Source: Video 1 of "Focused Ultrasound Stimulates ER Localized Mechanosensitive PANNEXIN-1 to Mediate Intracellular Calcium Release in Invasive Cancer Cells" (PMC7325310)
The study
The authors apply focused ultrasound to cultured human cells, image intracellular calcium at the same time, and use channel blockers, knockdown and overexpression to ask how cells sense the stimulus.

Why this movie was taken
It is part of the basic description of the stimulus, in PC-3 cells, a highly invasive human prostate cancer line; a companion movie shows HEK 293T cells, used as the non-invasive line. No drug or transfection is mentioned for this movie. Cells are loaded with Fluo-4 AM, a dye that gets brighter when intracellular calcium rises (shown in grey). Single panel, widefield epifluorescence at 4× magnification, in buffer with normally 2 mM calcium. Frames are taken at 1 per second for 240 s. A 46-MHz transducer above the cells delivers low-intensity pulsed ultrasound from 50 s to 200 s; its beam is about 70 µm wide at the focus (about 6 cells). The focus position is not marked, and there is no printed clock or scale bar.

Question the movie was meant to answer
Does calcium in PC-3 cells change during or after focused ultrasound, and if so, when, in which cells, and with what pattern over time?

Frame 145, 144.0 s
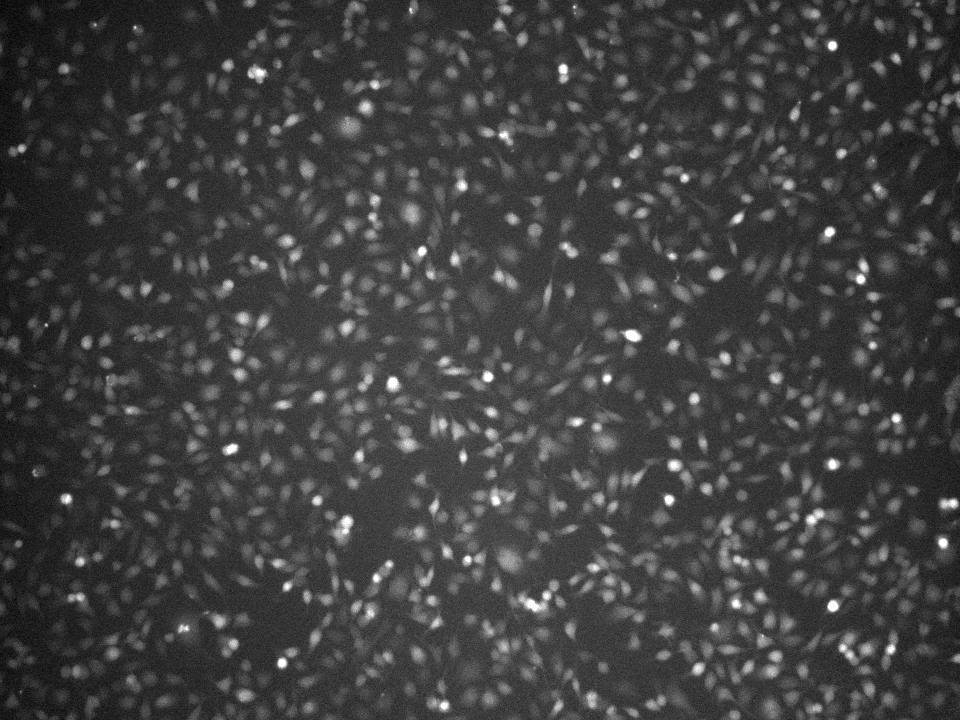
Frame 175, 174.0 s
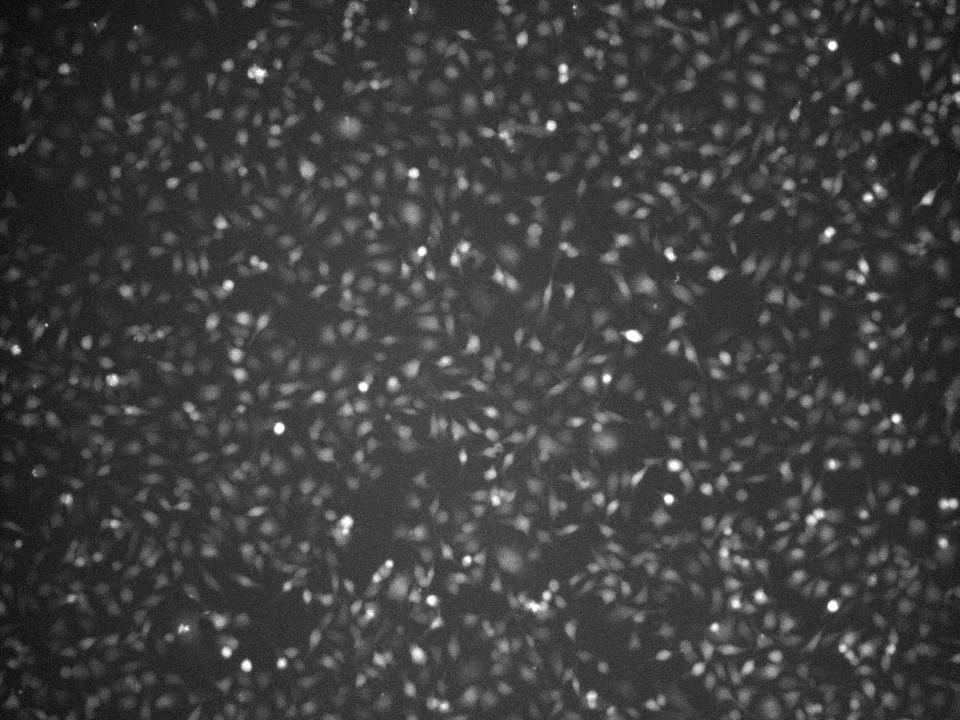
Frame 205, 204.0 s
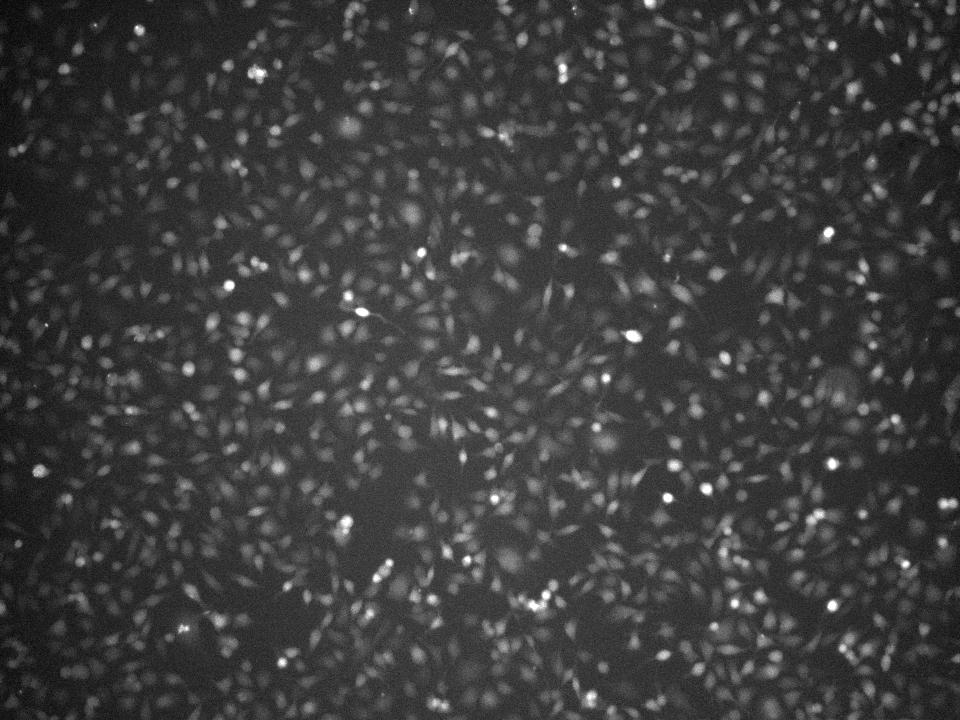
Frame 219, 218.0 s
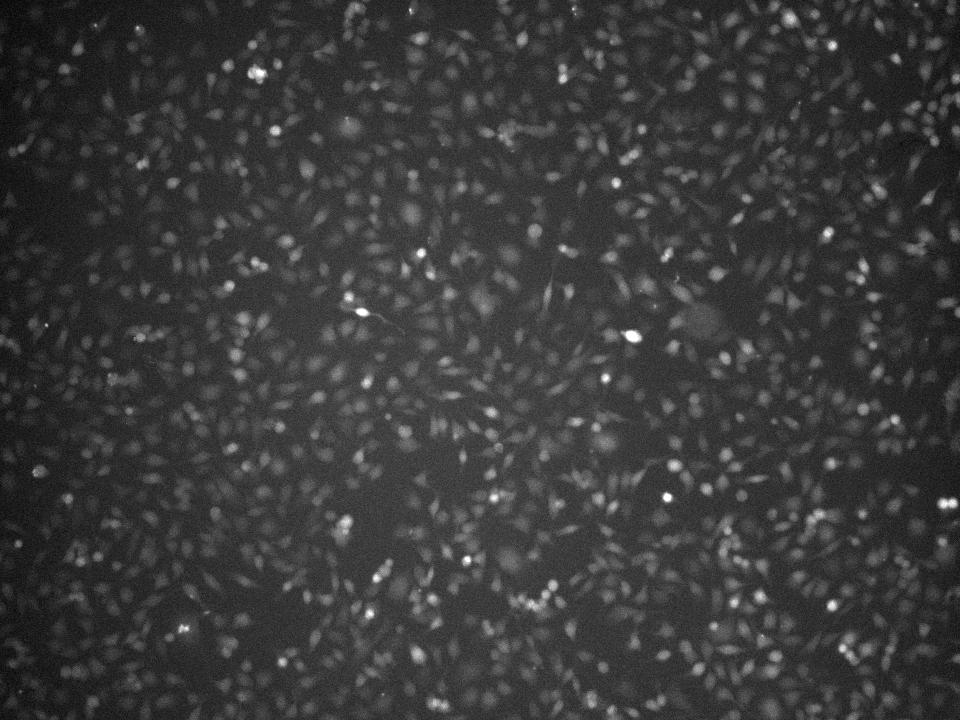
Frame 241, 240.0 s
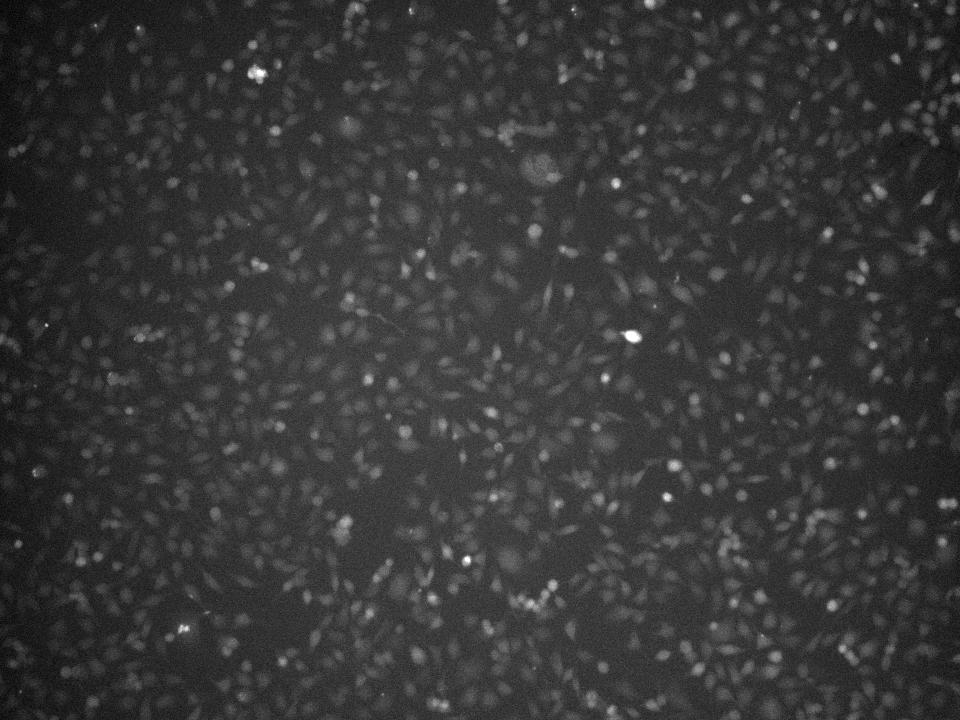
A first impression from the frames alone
Spike initiation stops within about 10 s of ultrasound offset, faster than an accumulated messenger should clear. Late in the stimulus about 70-110 strong upstrokes began per 10 s; only about 14 began in the first 10 s after 200 s, and almost none after 220 s. Turning on was slower: 5-10 s to the first responders and 25 s to the peak. If ATP had built up through the bath, many cells should keep oscillating until it was diluted or hydrolysed. The quick stop suggests (inference) that firing depends on a signal renewed continuously at each cell: local ATP release with rapid breakdown, direct flow or membrane stress, or entry needed to refill stores. The memory of the drive is apparently shorter than one typical 35 s cycle.

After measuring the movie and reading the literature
Calcium spiking fades soon after ultrasound stops
In three movies of prostate cancer cells, calcium spikes kept starting at an undiminished rate for about 6 seconds after the ultrasound went off, then fell to about a third by 8-13 seconds, while the raised calcium level took longer to drain in the movie where it could be measured well.

What could not be tested comes first. None of these movies measures ATP, slows its breakdown, removes a constant dose, or varies the pulse, so the cause of the stop is open.

What is seen is a real but softer effect than described. A tethered cell in S1 shows that ultrasound ended at about 198.5 s. From 1 to 6 s after that, spikes start at 1.05, 1.40 and 1.09 times the earlier rate in the three responding PC-3 movies. At 8.5-13.5 s they start at 0.30, 0.34 and 0.34 times, below all 66 sham windows in each movie. The reader's 14 spikes in the first ten seconds was not reproduced at any threshold.

The reader's own test was run in all three movies. In fairly regular cells, spikes due within 5 s occurred (11/15, 8/9, 5/7). Those due at 15-25 s mostly did not (9/51, 1/12, 4/15, against 218/295, 64/86, 51/109 at sham times). An earlier version anchored at 201 s, without the displacement filter, showed a deficit even for spikes due at once (0.41 against 0.48-0.76). It starts 2.5 s late, but the length of the hold should be treated as approximate. Counts in S3 and S6 are small. The HEK movies cannot test the point.

The inference drawn from the stop does not follow. Memory for spiking is indeed shorter than one cycle, but a messenger that has accumulated needs only to slip below each cell's threshold for firing to end. In S1 the raised calcium of 260 cells without spikes stays flat for about 6 s and drains over about 30 s, consistent with a decaying drive, though pumping and dye kinetics could contribute. Local release with quick breakdown fits nearly as well. Force on every cell is unlikely, since apyrase, suramin and PPADS abolish the response. Store refilling is not fully excluded: BTP2 is reported as normal, but its panel fades early. Distance gives no help: drain time rises outward in S3 and S6, not in S1, and the origin is poorly fitted.

The source paper plots the decline without discussing it in the passages read. Its cells go on giving smaller spikes, and in Fig 6 the responding fraction stays high after 200 s. A 45-MHz study in HIT-T15 cells already reports that ATP-dependent oscillations disappeared once ultrasound stopped. What is left as new is the time course in PC-3 cells: about 6 s of undiminished firing, then a fall. Interest is low.

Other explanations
1. Very local ATP release with rapid breakdown (about 18%). For: no clear outward-moving stop in S1 (half-times 18, 18, 17 s by distance). Against: needs a further slow step such as IP3 for the 6 s of undiminished firing. Not separable from the main view here.
2. Direct force or flow on each cell, no messenger (about 7%). For: stop follows offset. Against: 70 um beam but whole-field response; firing outlasts the force; blocked by apyrase, suramin and PPADS.
3. Loss of store refilling by calcium entry (about 6%). For: only single spikes in low or no external calcium (Fig 2D). Against: BTP2 and SKF96365 reported normal, though the BTP2 panel in Fig S3 fades during the stimulus, which leaves this rival open.
4. Artefact or run-down (about 4%). Against: stable focus and registration, injected spikes detected, 66 of 66 sham windows higher in each movie. For: the rate runs down during the stimulus, strongly in S3 and S6.

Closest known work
PMC7290496 (passages read) is nearest: HIT-T15 beta cells, 45-MHz low-intensity focused ultrasound; oscillations blocked by apyrase and suramin; after 3-min stimulation they 'disappeared as soon as the ultrasound stimulation was stopped' (Fig 5d; text read, figure not seen), and the authors conclude that continuous exposure is required. Same: stimulus class, purinergic oscillation, rapid stop. Left as new: PC-3 cells, rate over time at population scale, and undiminished firing for about 6 s before the fall.
PMC5545605 (passages read): PC-3, 50-200 s stimulus; several-second onset delay read as a second messenger effect; wave crosses cell-free gaps. No offset kinetics in the passages read.
PMC7804118 (passages read): Piezo1 HEK cells; shape recovery about 40 s after offset; deformation, not spiking.
PMC6190056 (passages read): ATP switching in endothelium; no offset time found.

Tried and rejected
Thresholds 5-40 and 2- or 3-s rises: none gives the reader's collapse to 14.
Brief off-burst: a check gave 1.44, 1.71 and 1.68 at 1-3.5 s, but event times fall on half-seconds, so that 2.5-s window holds three samples and is inflated (sham medians 1.11, 1.13, 0.92). The alternating 2.5-s values in a check are affected in the same way. Over 1-6 s only S3 exceeds all shams (1.40, 0 of 66 equal or higher); S1 7 of 66, S6 3 of 66. Flow relaxation at offset is a possible cause in S3. Not claimed.
'Responders' at 49-50 s are mostly displaced cells: 9% one-signed in S1, 17% in S3.
Fitted wave origin is poorly defined (rho 0.28, 0.11, 0.20), so distance results are weak.
Debris tracking before 215 s unreliable.
Searches for a PC-3 ATP-washout time course found none.

